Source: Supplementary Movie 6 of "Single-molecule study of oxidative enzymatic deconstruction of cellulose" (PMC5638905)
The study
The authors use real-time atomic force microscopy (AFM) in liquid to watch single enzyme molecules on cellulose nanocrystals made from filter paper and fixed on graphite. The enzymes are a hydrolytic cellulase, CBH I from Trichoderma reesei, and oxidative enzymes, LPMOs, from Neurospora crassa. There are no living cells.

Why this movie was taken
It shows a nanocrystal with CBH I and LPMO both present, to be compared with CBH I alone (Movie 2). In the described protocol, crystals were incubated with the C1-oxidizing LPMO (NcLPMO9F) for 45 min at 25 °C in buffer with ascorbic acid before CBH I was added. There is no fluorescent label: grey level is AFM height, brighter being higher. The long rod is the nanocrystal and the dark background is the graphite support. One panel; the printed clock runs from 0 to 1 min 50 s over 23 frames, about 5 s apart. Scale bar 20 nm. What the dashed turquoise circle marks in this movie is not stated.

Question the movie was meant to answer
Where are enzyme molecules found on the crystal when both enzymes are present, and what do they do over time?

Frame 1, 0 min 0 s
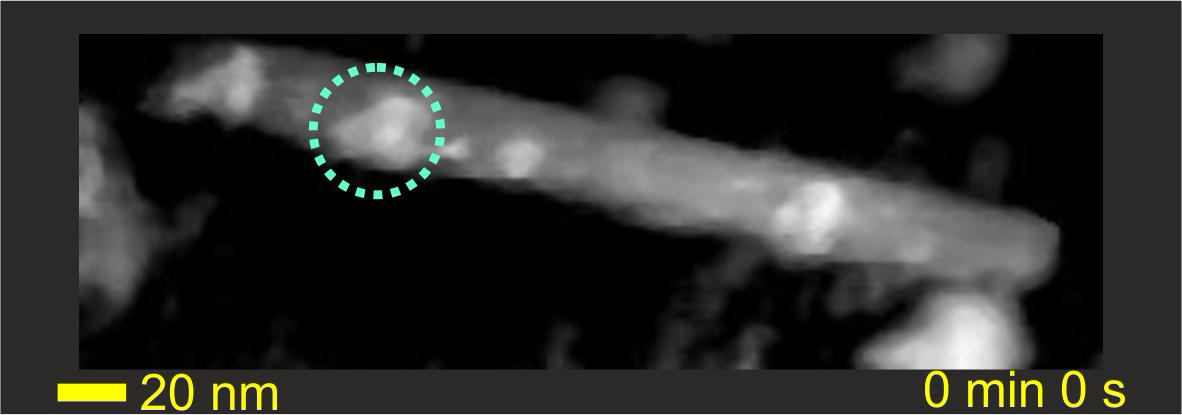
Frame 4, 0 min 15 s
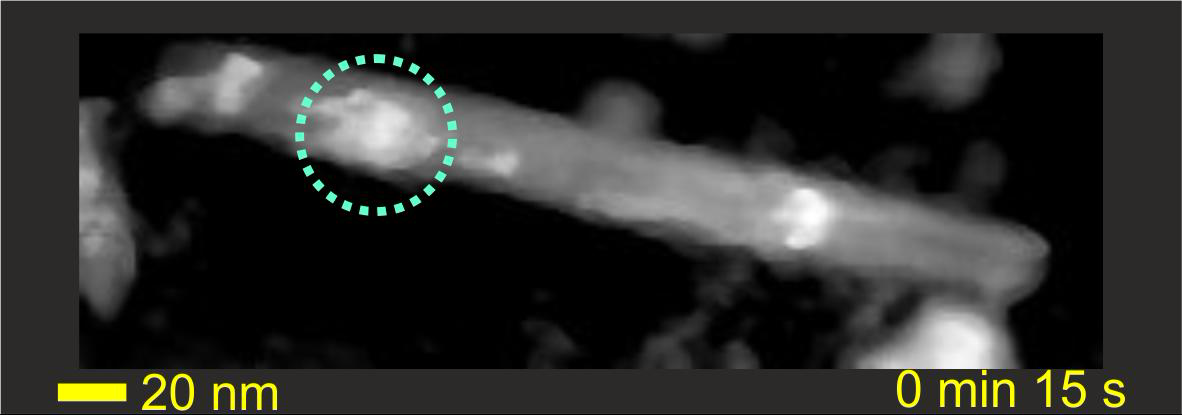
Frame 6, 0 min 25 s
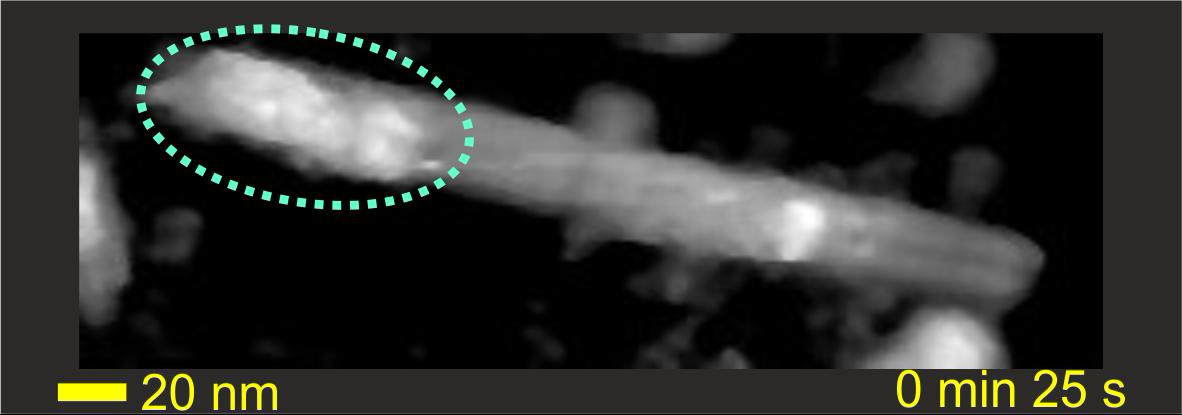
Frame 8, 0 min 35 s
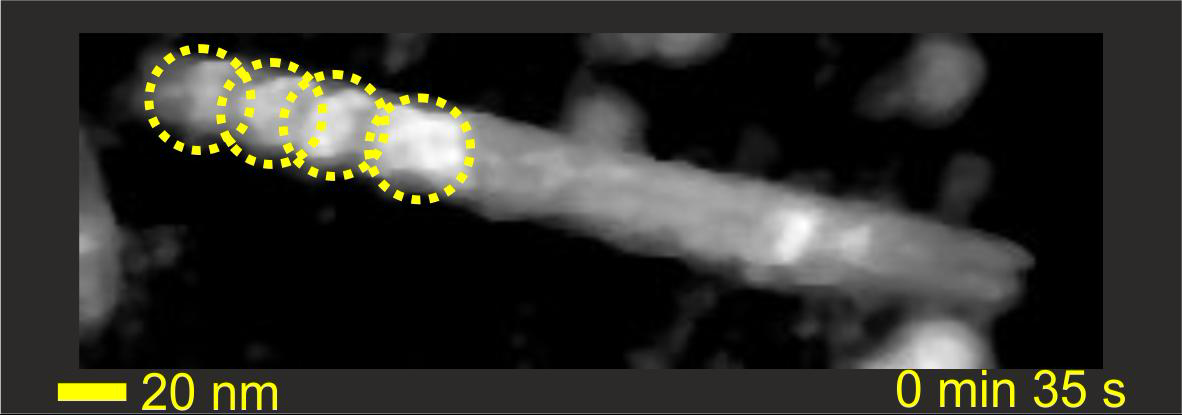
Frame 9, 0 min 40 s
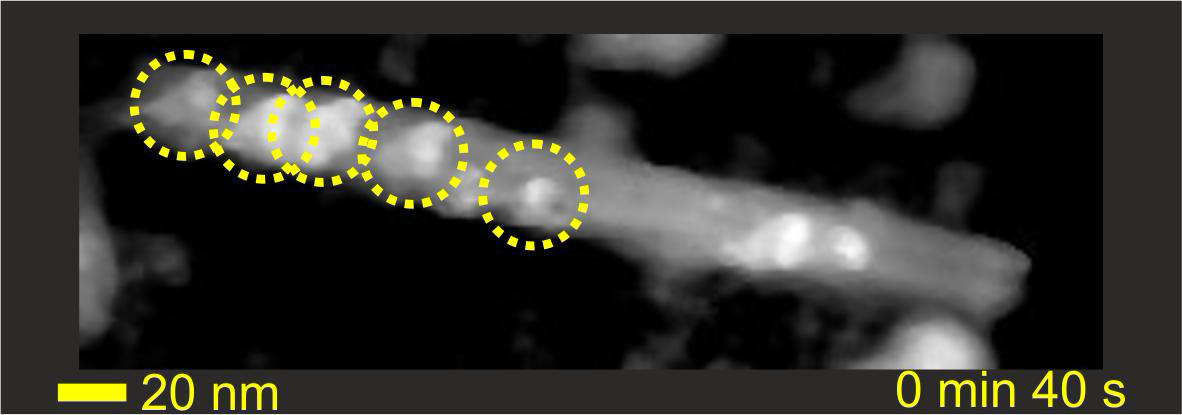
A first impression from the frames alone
A fixed internal stop or binding zone keeps being refilled while the enzymes behind it turn over. Seen: the small neighbour of the first circled body sits roughly 85-92 nm from the tall body at 0-15 s. From about 55 s to 1 min 45 s the innermost long-lived group is again about 90-105 nm from it, although its shape and size change and the bodies behind it come and go. At 1 min 50 s it shifts about 10 nm inward. The crystal surface beyond it stays mostly bare. My notes recorded these distances separately and never joined them into one recurring location. Known: crystal defects, chain ends and other bound enzymes can stall CBH I. Inference: one structural feature (a dislocation, an oxidized chain end or an LPMO-cut patch) may both recruit enzyme and stop its advance, so the crowding would be set by the substrate and not only by enzyme meeting enzyme. The early and later positions match only to about 10 nm, so they may be two sites.

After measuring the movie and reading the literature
Cellulose enzymes keep stopping at one place
In 11 of 12 frames from late in a movie of one cellulose crystal, crowded enzymes end at nearly the same place, most simply because a long-lived stuck enzyme sits there, though a flaw in the crystal that holds enzymes is not ruled out.

Cellobiohydrolase I (CBH I) walks along cellulose chains and can queue behind obstacles. The first reader proposed that on this LPMO-treated crystal the queue ends at one fixed place that is repeatedly refilled, so the substrate sets the crowding. What would decide this, the same crystal before LPMO and sub-second sampling, does not exist in the files, and the refilling claim rests on one event.

The front itself is real. I registered all 23 frames on the crystal and on two graphite bumps. The variance map ends sharply about 91 nm from the tall body, and in 11 of 12 frames 11-22 the inner edge lies at 88-95 nm. It is not fixed throughout: it stands at 116-118 nm in frames 4-7, small bodies lie beyond it at 70-77 nm in frames 9-11 and 16, and in frame 23 it moves inward.

The site is empty in frames 5-7 and raised in 16 of 16 frames afterwards, with part of the same patch raised throughout. That is one vacancy and one return. The match between the early small body and the later group arises by chance in about 10-38% of trials, depending on the null.

The most economical reading is a long-lived immobile enzyme acting as a roadblock. The authors mark the body at 95-100 nm as immobile in four frames and one body approaching from 141 to 111 nm as moving. LPMO stays bound for about a minute without moving, and Cel7A is mostly static for tens of seconds, stalling even without jams. That one molecule stays, and that it blocks others, is inference; its identity cannot be read because the display gamma was altered.

A substrate feature remains possible. The bare surface shows no step there, but a chain end would not show. Movie 2, with CBH I alone, first seemed to help: the authors' circles return to two positions more often than uniform placement predicts. Objective detection did not confirm this at any of three thresholds (p = 0.16, 0.15, 0.053), and control positions had as many height-based visits. Movie 5 circles also recur, without a chance test. I do not count either as a repeat.

The paper already describes stationary and mobile clusters in this movie and likens them to traffic jams. Its figures for combined enzymes, including Supplementary Fig 4, show crowding but no fixed front. A fibre-scale study found no dislocation preference for T. reesei CBHI. What is new is only the measured position and persistence of one front in one crystal: a new case of a known kind.

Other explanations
1. Fixed substrate feature that recruits and stops enzymes: about 28%. FOR: one vacancy then a return near the same place. AGAINST: only one refill; bodies at 70-77 nm; no visible step at 90-100 nm on the bare surface of frames 5-7 (grey 112-133 from 110 to 90 nm, 121-141 at 80-70 nm; the rise comes inward of about 65 nm); Movie 2 support fails objective detection. Gamma change and filtering could hide a small defect.
2. An LPMO-made site specifically: about 5%, counted within rival 1. The needed test, the same crystal before LPMO, does not exist in the files.
3. Chance: independent static binders, the innermost happening to lie there: about 13%. Occupancy at 140-160 nm is as high.
4. Imaging artefact (drift, scaling, tip drag): about 2%. Independent landmarks agree; gamma was altered, which changes grey, not position.

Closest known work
Nearest opened: PMC5638905 (source): same movie, stationary/mobile clusters likened to traffic jams, immobile body marked. Left as new: only the measured front position and its persistence in one crystal. PMC8390518 (opened, passages): Cel7A mostly static; about 77% of processive runs end in stalls without jams; no LPMO, no recurring site in the passages read. PMC4666858 (opened, passages): on filter-paper fibres only H. insolens EGV preferred dislocations, so T. reesei CBHI did not; fibre scale. PMC5815216 (opened, passages): AFM of another LPMO with a CBH I; no fixed stop in the passages read. PMC10799419, PMC8047454 (abstract openings only): lignin impedes Cel7A; C1-LPMOs impede CBHs. Igarashi 2011 Science, traffic jams: cited in checks, not opened.

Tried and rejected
Drift or re-centring: rejected. Visible step at the site: not found. Unusually high occupancy: rejected. Movie 2 fixed sites: objective detections do not cluster beyond chance (131, 82, 52 visits at thresholds 18, 25, 32; p = 0.16, 0.15, 0.053); height-threshold visits at the site (7) are no more than at control positions (3-8). Those detections are noisy, so this is a weak negative. Telling LPMO from CBH I by height: unusable, gamma changed.

